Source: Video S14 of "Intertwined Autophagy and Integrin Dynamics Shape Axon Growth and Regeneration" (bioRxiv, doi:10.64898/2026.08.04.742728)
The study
The authors culture pieces of dorsal root ganglia from adult mice on laminin for three days and film vesicles in the living distal axons, to ask how autophagy and integrins, the receptors that attach axons to the matrix, relate to each other.

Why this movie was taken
It belongs to a set of four (Videos S13-S16) in which integrin activity is changed for 3 h before filming: control, aggrecan (used to inactivate integrins), manganese (used to activate them), and both together. The movies carry no treatment label; from the order in the figure this one is most likely aggrecan, 50 µg/mL. The mice express LC3B, an autophagic vesicle marker, tagged with both RFP and EGFP. Autophagosomes show both colours and look yellow; autolysosomes, which are acidic, lose the green and look red only. Single panel, spinning disk confocal, 1 frame per second for 2 min. The scale bar is unlabelled; the matching figure uses 10 µm.

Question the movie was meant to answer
In an axon with this integrin treatment, which autophagic vesicles are present, yellow or red, and do they move, and in which direction?

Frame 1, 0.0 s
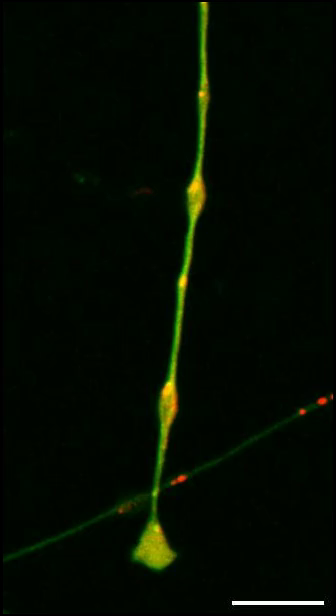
These are the distal ends of adult sensory axons, attached to laminin through integrins. LC3B exists as a soluble cytosolic pool and as a lipid-anchored form on autophagic membranes, so the tandem tag reports both the axoplasm and its vesicles. In other neurons, autophagosomes form largely near the axon tip, and dynein carries them toward the soma as they fuse with late endosomes and lysosomes. Acidification then quenches EGFP while RFP persists. The experiment asks whether inactivating integrins, probably with aggrecan here, changes which vesicles are present and how they travel.

The main axon ends in a compact, triangular tip filled with both fluorophores, mostly diffuse LC3B. Its blunt edge suggests a stalled or poorly spreading growth cone, though LC3B would show thin filopodia poorly. A dual-labelled spot at its neck and others along the shaft are candidate autophagosomes. Two varicosities hold concentrated LC3B, and the one nearer the tip has an RFP-rich flank, so it may contain both immature and acidified compartments. The thinner crossing axon has little soluble LC3B but carries discrete RFP-only autolysosomes, some of them paired.

Movement cannot be judged yet. In the main axon, retrograde means away from the tip; the crossing axon's polarity is unknown.

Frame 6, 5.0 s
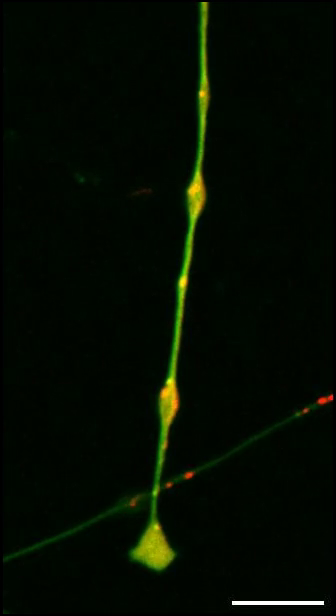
The two axons differ in vesicle motility. In the crossing axon, autolysosomes make short, mostly sub-micrometre moves. The pair beside the crossing point separates: the larger one jumps away from the main axon between 1 and 2 s, then jitters, while its smaller partner creeps the opposite way. Opposed moves within one axon rule out simple drift of the axon and probably reflect brief, competing dynein and kinesin pulls rather than sustained transport. RFP-bearing signal across the junction also shifts about 1.5 µm toward it.

Farther along, a single-looking spot resolves into an RFP-rich vesicle and a fainter one retaining some EGFP. This qualifies my earlier "RFP-only" description: two overlapping vesicles probably separated, though fission is possible.

In the main axon, the dual-labelled spots stay at their positions in the neck and shaft, with only slight rearrangement inside the varicosities. These candidate autophagosomes look paused or tethered, but five seconds is too short to call them stalled, or to blame integrin inactivation.

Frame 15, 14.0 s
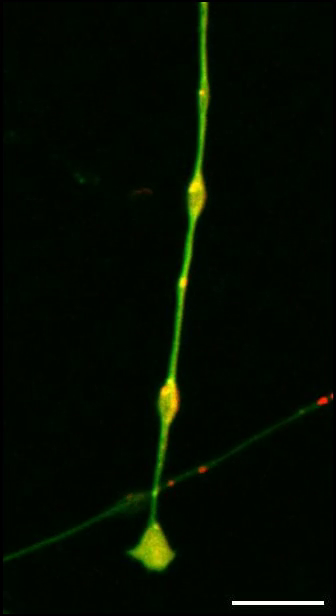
The autolysosomes in the crossing axon now look motor-driven: they make brief runs separated by long pauses. The larger one beside the crossing jumps just over 1 µm away from the main axon between 5 and 6 s, within the speed range of fast microtubule motors. It then nearly stops, while its smaller partner only wobbles, so motor engagement is probably controlled vesicle by vesicle.

Farther along, the RFP-rich vesicle leaves its faint EGFP-bearing neighbour between 6 and 8 s. It probably joins the autolysosome cluster beyond, which no longer resolves as two vesicles at 8 s, though loss of focus is possible. The EGFP-bearing spot stays put, supporting two distinct vesicles over my fission alternative. With this axon's polarity unknown, these runs cannot be called retrograde.

In the main axon, the dual-labelled candidate autophagosomes hold position in neck and shaft, and the tip does not advance. After 14 s without a visible run, prolonged pausing or tethering becomes likelier, but integrin inactivation cannot be blamed without the control.

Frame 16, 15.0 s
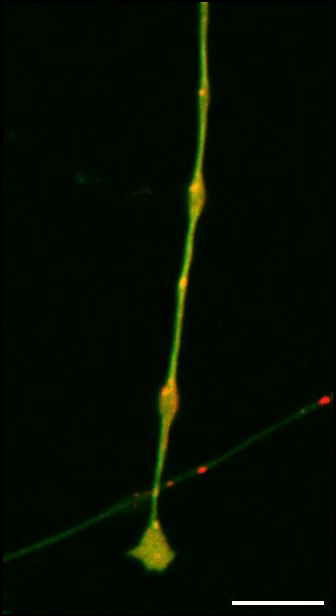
The axons show no clear transport over this second. The main axon shifts toward RFP along its whole length, in the diffuse LC3B of shaft, varicosities and tip as well as in the spots. Autolysosome maturation would quench EGFP vesicle by vesicle, so this uniform change is more likely a shift in focus or detection, and I would not read it as new acidification.

The sharper view reveals more vesicles. Across the junction, a faint smear resolves into about three small RFP-rich puncta, so the "vesicle" I described there as shifting at 5 s may have been several. The tip now shows a compact dual-labelled spot within its diffuse LC3B, a candidate autophagosome, though whether it formed there is unknown.

The two autolysosomes beside the crossing stay put, consistent with the long pauses seen earlier. The main axon's neck and shaft spots also hold position, extending their pause without explaining it.

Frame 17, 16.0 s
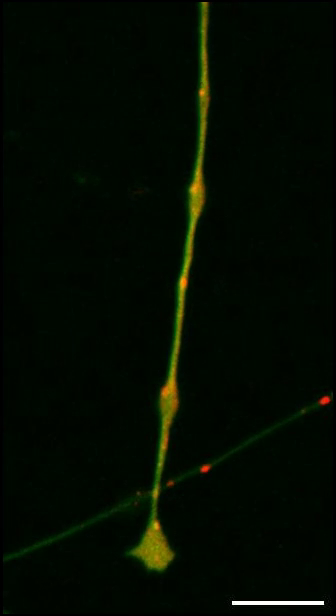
The larger autolysosome beside the crossing resumes a slow step, moving about 0.3-0.4 µm farther from the main axon, while its smaller partner stays put. This step follows the same direction as its earlier jumps, so the autolysosome's travel now looks biased one way rather than back-and-forth, probably by one motor type winning intermittently. Without knowing this axon's polarity, I still cannot say whether that motor is dynein or kinesin. Across the junction, at least one small RFP-rich punctum shifts by a similar amount toward the main axon, but it is too faint for one step to count as transport.

In the main axon, the candidate autophagosomes of neck and shaft remain in place, as does the spot in the varicosity nearer the tip. That spot looks more RFP-rich, but the shaft does too, so acidification is not established. The compact tip spot I noted at 15 s is now barely distinguishable from the diffuse LC3B, which weakens its identification as an autophagosome.

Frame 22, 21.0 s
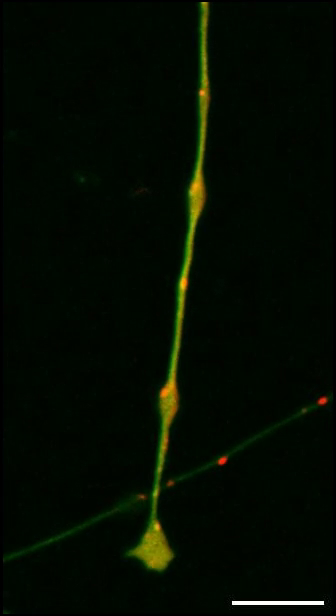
The larger autolysosome beside the crossing now makes its longest journey so far, about 2 µm in 5 s, always away from the main axon. Its speed varies, from roughly 0.7 µm/s in the first second to a near-pause, then about 0.4 µm/s, which fits one motor type repeatedly engaging with a persistent bias. Its smaller partner makes no net progress.

The faint EGFP-bearing spot farther along moves about 0.8 µm toward the main axon and returns by 20 s, so it is not stationary, as I had suggested, and may switch between opposing motors. The distal autolysosome creeps 0.3-0.4 µm toward the main axon. A second RFP-rich vesicle shows beside it at 18-19 s and is gone by 20 s, probably crossing the edge of view. Across the junction, small puncta gather into one short cluster, but fusion is not shown.

In the main axon, the candidate autophagosomes of neck and shaft hold position, but a small RFP-rich punctum between the nearer varicosity and the crossing starts to edge tipward, about 0.5 µm by 21 s. The tip does not advance, though one shoulder has drawn out into a short spike, so its edge is still being remodelled. A treatment shared by both axons cannot alone explain their different motility.

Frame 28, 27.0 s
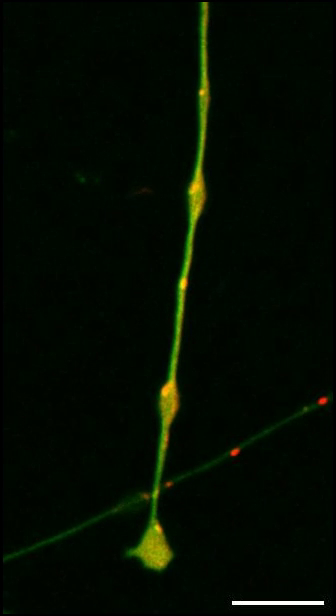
The main axon shows its first clear run, and it is anterograde: the small RFP-rich punctum between the nearer varicosity and the crossing travels about 2.6 µm tipward and reaches the crossing by 27 s, at roughly 0.4 µm/s. Kinesin probably drives it. Other spots stay put, the neck spot wobbling without a run, so this axon supports motor transport while its larger candidate autophagosomes pause.

The larger autolysosome in the crossing axon makes another run away from the main axon, covering about 1.6 µm. It barely moves in the first second, accelerates to roughly 0.5 µm/s between 23 and 25 s, then stops again, a repeated one-way pattern of run and pause. Its smaller partner creeps 0.4 µm the opposite way by 25 s and then partly returns, while the puncta across the junction drift about 0.4 µm toward the main axon. The distal autolysosome and its faint EGFP-bearing neighbour only jitter.

EGFP strengthens along the main axon by 27 s, reversing the earlier shift. Because vesicles and diffuse LC3B change together, this supports focus or detection over altered acidity, so my 16 s impression of a more RFP-rich varicosity spot should be dropped.

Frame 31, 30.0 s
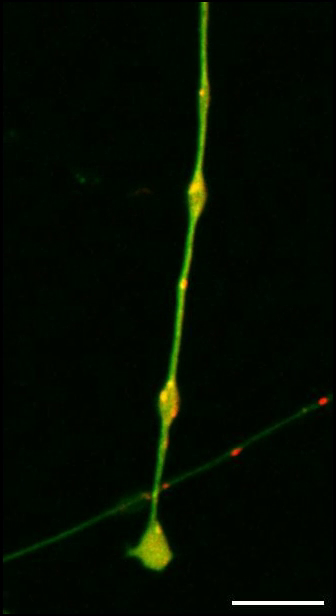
The varicosity nearer the tip becomes the most active part of the main axon, as vesicles rearrange inside it without leaving. Its large dual-labelled spot, a candidate autophagosome, creeps about 0.5 µm tipward over 3 s. An RFP-rich compartment also becomes distinct on the opposite flank at 28 s and shifts a similar distance tipward by 29 s, fitting a mixed population of immature and acidified vesicles. A second dual-labelled spot appears at the shaftward end at 28 s, but arrival, separation from a neighbour or a focus change could explain it. This is probably local mixing within a swelling; it is too short and slow to call anterograde transport. Candidate autophagosomes in neck and shaft still make no run.

In the crossing axon, the larger autolysosome pauses again. Its smaller partner slips 0.4-0.5 µm toward the main axon, mostly between 28 and 29 s, so neighbouring autolysosomes again move independently.

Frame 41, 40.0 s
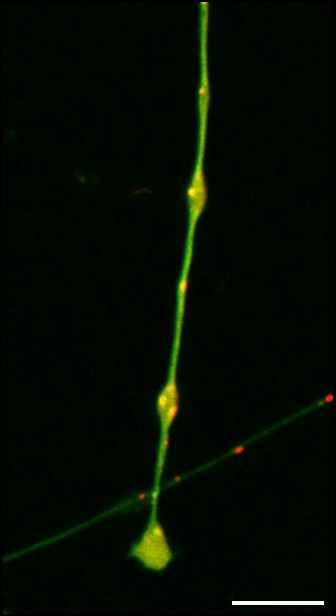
The crossing axon carries vesicles in opposite directions. The smaller autolysosome beside the crossing switches from local wandering to directed movement: after staying near the junction until 32 s, it travels about 1.5 µm away from the main axon by 37 s, averaging 0.3 µm/s, then nearly stops. This corrects my 21 s picture of a vesicle making no net progress. A change in the balance of opposing motors, or release from an obstacle at the crossing, could explain it. The faint EGFP-bearing vesicle moves about 1.8 µm the same way and closes on the distal autolysosome without fusing. The larger and distal autolysosomes each creep about 0.6 µm, similar enough that slight stretching of the axon could contribute.

On the other side of the junction, beside a faint swelling of diffuse LC3B, a small RFP-bearing punctum that had been paused runs the opposite way along this axon, about 7.5 µm between 33 and 37 s, near 2 µm/s. Its speed implies well-engaged motors of the type opposing those moving the pair. Polarity remains unknown.

In the main axon, vesicles rearrange within the varicosity nearer the tip, while candidate autophagosomes elsewhere make no run. The tip's lateral spike shortens, and its leading edge does not advance.

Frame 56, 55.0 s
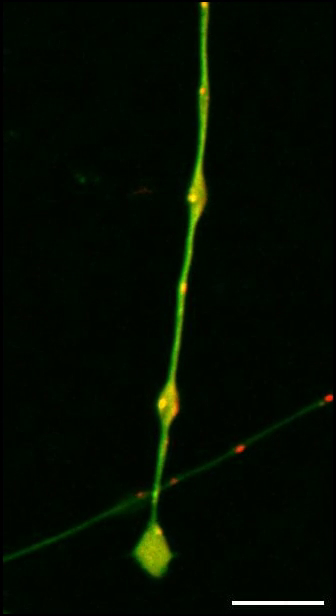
The main axon's neck vesicle, a dual-labelled candidate autophagosome, makes its clearest move yet but does not begin sustained transport. Between 42 and 45 s it shifts about 0.8 µm shaftward, the retrograde direction, holds until 48 s, then returns by about 52 s. A brief dynein pull countered by kinesin or an elastic tether could explain this; the remodelling tip may also drag it.

The tip changes from a blunt triangle to a more pointed diamond, and its leading edge advances about 0.6-0.8 µm. It therefore remains dynamic, so my suggestion of a fully stalled growth cone was too strong, though this may be reshaping rather than outgrowth. Over the same seconds the dual-labelled spots in the farther varicosity and between the varicosities creep 0.4-0.6 µm tipward, and another dual-labelled vesicle edges into view from the upstream shaft. The spot just downstream of it does not move, so this could be slow transport or gentle local stretching of the axon as the tip reshapes.

In the crossing axon, the outward movement seen by 40 s lapses: the smaller autolysosome slips back about 0.5 µm toward the junction by 54 s, while the larger and the distal pair hold position. Vesicle mobility persists here, but with little net transport.

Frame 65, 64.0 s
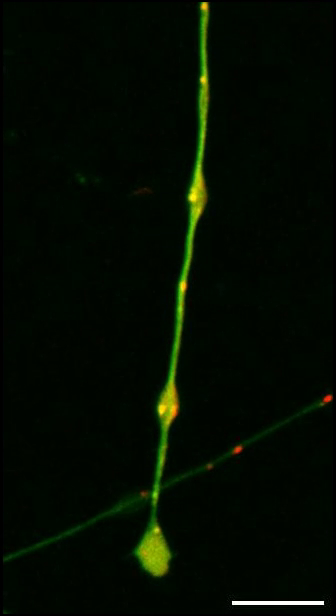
The smaller autolysosome beside the crossing makes the longest run so far among the large vesicles, about 4 µm in 9 s away from the main axon. It covers nearly 2 µm by 58 s, almost pauses until 60 s, then continues at about 0.5 µm/s. Its larger neighbour slips back about 0.3 µm, so the gap between them roughly halves. The lapse in outward bias at 55 s was therefore temporary. If autolysosomes here travel mainly retrogradely, as in other neurons, dynein is the likely motor and the soma lies that way, but the movie cannot show this.

In the main axon, the dual-labelled spot upstream of the farther varicosity, after holding position until 60 s, moves about 1.3 µm away from the tip by 64 s. This is the clearest net retrograde step there, so this candidate autophagosome is not permanently tethered. The spot in the varicosity nearer the tip creeps up to 0.5 µm tipward, and between that varicosity and the crossing a diffuse LC3B-rich patch also edges tipward. The tip rounds without advancing.

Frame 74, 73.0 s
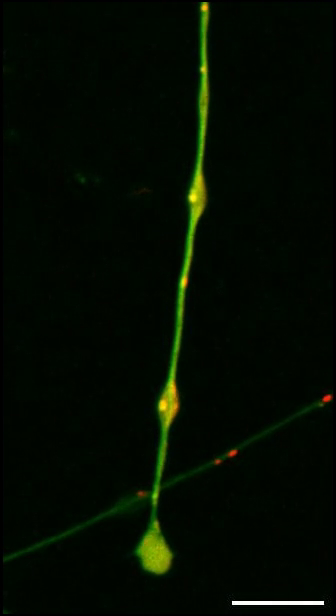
The two autolysosomes beside the crossing converge from opposite directions. The smaller pauses until 68 s, then runs about 1.4 µm outward by 73 s. The larger shifts 0.6-0.7 µm toward the main axon, mostly after 70 s. Their gap halves again, to just under 2 µm, so fusion is not shown. Drift cannot explain opposed moves while the distal pair stays put, and the larger vesicle's reversal weakens my outward bias. Opposing motors probably compete on each vesicle.

In the main axon, retrograde movement becomes more convincing. The dual-labelled spot upstream of the farther varicosity travels about 1.1 µm away from the tip, mostly between 66 and 70 s at roughly 0.25 µm/s, then pauses. The RFP-rich, still dual-labelled spot between the varicosities follows the same direction by 0.7 µm, then partly returns. Dynein probably drives these steps, but pauses and backslips limit net transport.

The neck's bright candidate autophagosome loses its compact form between 65 and 68 s, becoming a dimmer streak that edges about 0.5 µm shaftward. Both labels fade together, RFP no less than EGFP, so this is not acidification; the vesicle probably left focus, changed shape or separated from a neighbour. The tip stays rounded without advancing.

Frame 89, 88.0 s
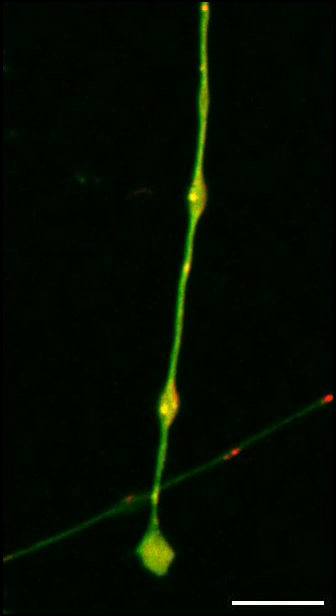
The crossing axon carries a vesicle on a sustained run far faster than its stop-start autolysosomes. A faint RFP-bearing punctum leaves the neighbourhood of the distal autolysosome at 76 s, passes the paused pair at about 79 s and the main axon at about 82 s, and nears the far edge of view at 88 s. Seen in nearly every second, it covers over 36 µm in 12 s, about 3 µm/s, so neither paused autolysosomes nor the crossing blocks the track. It travels opposite to the pair's earlier runs and in the same direction as the faster punctum at 33-37 s, so each direction is open here. The two autolysosomes draw nearly into contact, but fusion is not established. The faint EGFP-bearing vesicle is no longer resolved beside the distal autolysosome, perhaps through overlap.

In the main axon, a dual-labelled vesicle slips out of the shaftward end of the nearer varicosity, reaching about 1 µm into the shaft by 77 s, and is back inside by 80 s, so the varicosity recaptures it or opposing motors pull it back. The spot between varicosities moves about 1.6 µm retrogradely between 80 and 86 s at 0.25 µm/s, then pauses, supporting intermittent dynein transport. The tip becomes angular without clear advance.

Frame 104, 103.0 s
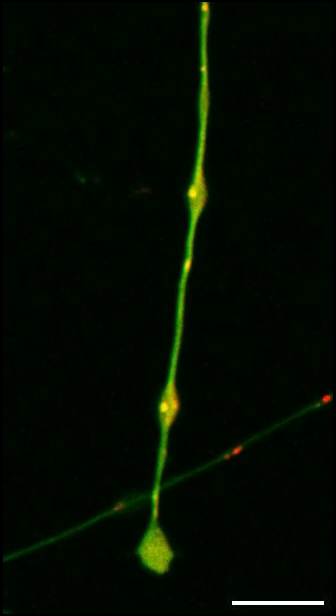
Close contact between vesicles in the crossing axon does not lead to fusion here. The paired autolysosomes nearly merge at 93-96 s but are resolved again by 100-103 s, about 1 µm apart, with little net travel. The faint EGFP-bearing vesicle reappears beside the distal autolysosome at 103 s, so its loss at 88 s was probably overlap. The fast punctum near the edge is gone by 90 s, consistent with it leaving the view. Across the junction, the small RFP-bearing puncta first edge toward the main axon, then move about 2 µm away between 93 and 103 s. At roughly 0.2 µm/s, this is far slower than the fast run, though in the same direction.

In the main axon, the spot between varicosities steps retrogradely by 92 s, slips back and partly recovers, so its earlier run is not sustained. The dim neck vesicle, which still carries both labels with RFP the clearer, resumes moving: from 96 to 103 s it creeps about 1 µm shaftward, the retrograde direction, at 0.15 µm/s. It is probably the neck vesicle that lost its compact form earlier, though that identity is not certain. The tip smooths slightly without advancing.

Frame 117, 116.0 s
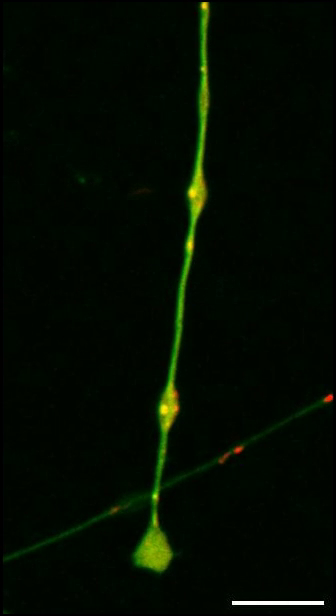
The main axon's spot between varicosities makes its longest retrograde advance, about 2.1 µm. It steps by 105 s, pauses until about 111 s, then reaches roughly 0.35 µm/s after 112 s. Its repeated direction fits intermittent dynein pulling on a dual-labelled, so probably incompletely acidified, vesicle. The faint neck vesicle does the opposite: after pausing until 112 s it moves about 1.3 µm tipward by 116 s, so its earlier shaftward progress is lost.

In the crossing axon, fast traffic recurs. One faint RFP-bearing punctum moves from near the distal autolysosome at 112 s to between the paired ones at 116 s, averaging 2.5 µm/s and accelerating. Another, less certain, appears to pass through the junction between 112 and 116 s at about 2.2 µm/s. Both travel in the same direction as the run at 76-88 s. The larger autolysosome shows little net movement while the smaller drifts about 0.7 µm toward the main axon, so motility again differs between neighbouring vesicles.

The main axon's tip broadens and shows a faint lateral spike, probably a filopodium, without advancing: local exploration rather than outgrowth.

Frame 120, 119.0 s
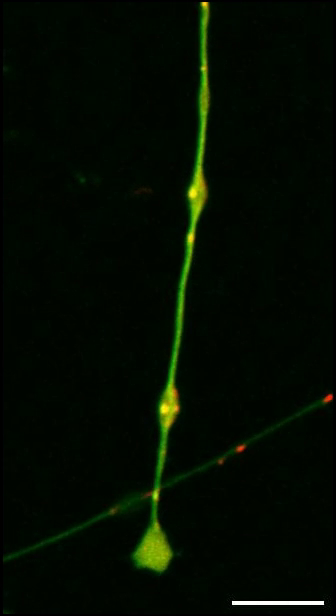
The crossing axon carries its fast vesicle past the paused ones and through the crossing. The faint RFP-bearing punctum slips past the smaller paired autolysosome, which does not move, and lies just beyond the main axon by 119 s. It covers about 9.5 µm in 3 s, accelerating from roughly 2.1 to 3.7 µm/s. Like the earlier fast puncta it travels only in this direction, against the net drift of the large autolysosomes before 73 s, which suggests a different balance of motors. It carries little visible EGFP, though its dimness could hide some.

In the main axon, the dual-labelled spot between the varicosities advances another 0.7-0.8 µm retrogradely at about 0.25 µm/s. The neck vesicle creeps back to the tip's base, and the tip does not advance.

Over two minutes, the movie shows slow, intermittent retrograde movement of some dual-labelled vesicles in the main axon, with brief tipward moves as well, and bidirectional, RFP-dominated traffic in the other. Even if integrins were inactivated, autophagic transport was not abolished; whether it was altered requires the control.

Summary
LC3B-tagged vesicles travel along these axons by a contest between motors, probably dynein and kinesin, interrupted by pauses and perhaps tethering. The tip-ended axon has abundant diffuse LC3B and dual-labelled spots, candidate autophagosomes. For the first minute most of these spots made no run, while a small RFP-rich punctum ran about 3 µm tipward to the crossing (16-27 s). From about 60 s some spots stepped retrogradely: the one upstream of the farther varicosity moved about 2.5 µm by 73 s, and the one between the varicosities about 5.6 µm by 119 s, in runs near 0.25-0.35 µm/s. The neck vesicle dimmed in both labels at 65-68 s, crept shaftward, then came back. The tip changed shape, with short-lived spikes, but made no lasting growth.

The crossing axon has little diffuse LC3B but several RFP-dominant autolysosomes. The larger one beside the crossing moved outward in bursts until about 40 s, and the smaller followed at 32-37 s and 55-73 s. They came into close contact around 88-96 s and separated again, with no fusion shown. Small, faint RFP-bearing puncta ran the opposite way at about 2-3.7 µm/s (33-37, 76-88 and 112-119 s).

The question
The movie answers this partly. Both vesicle classes are present: mainly yellow vesicles in the tip-ended axon, some RFP-rich, and mainly red ones in the crossing axon (0, 40 and 119 s). Both can move. Comparing 60, 73 and 119 s shows net retrograde movement of two yellow vesicles; others, at the neck and in the varicosities, shift back and forth or creep with little net progress. One red-rich punctum there moved anterogradely (16-27 s). In the crossing axon red vesicles move both ways (large ones outward, 0-73 s; small fast ones the other way, 33-37, 76-88 and 112-119 s), but its polarity is unknown, so neither direction can be called retrograde. The treatment is inferred. In the companion movie that is most likely the control, one red-rich vesicle runs about 28 µm retrogradely (near 0.75 µm/s) while other vesicles pause or creep. The large yellow vesicles here show no such long run, but one axon per condition, with different vesicles in each, cannot show an integrin effect.

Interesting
1. Small, faint RFP-bearing puncta run roughly tenfold faster than the large autolysosomes' average, pass paused ones and the crossing, and all go one way, opposite to the large vesicles' net movement before 73 s. They may carry a different motor set, or be small lysosomes containing LC3B remnants. In the likely control, a similar punctum runs tipward at about 2.2 µm/s, so these may be anterograde; if so, the large vesicles' outward moves were retrograde. The 76-88 s and 112-119 s runs are secure; identity and polarity are not. Test with LAMP1 or LysoTracker labelling, a polarity marker, faster imaging and separate dynein and kinesin inhibition.

2. Neighbouring axons differ: one has much diffuse LC3B and yellow vesicles, the other little and mostly red ones. This could reflect neuron subtype, distance from the tip or autophagic flux, but calibre and expression level also matter. I am sure of the difference, not its cause. Test with subtype markers, a volume dye and bafilomycin, tracing each axon to its soma and tip.

3. Varicosities hold yellow and RFP-rich compartments that rearrange inside (27-40 s); one dual-labelled vesicle slips about 1 µm into the shaft and returns within seconds (73-80 s). They may be sites of retention or maturation. Confidence in retention is moderate from this single return, and low for maturation, because thickness and focus affect brightness. Test with longer volumetric imaging, microtubule labelling and correlative electron microscopy.

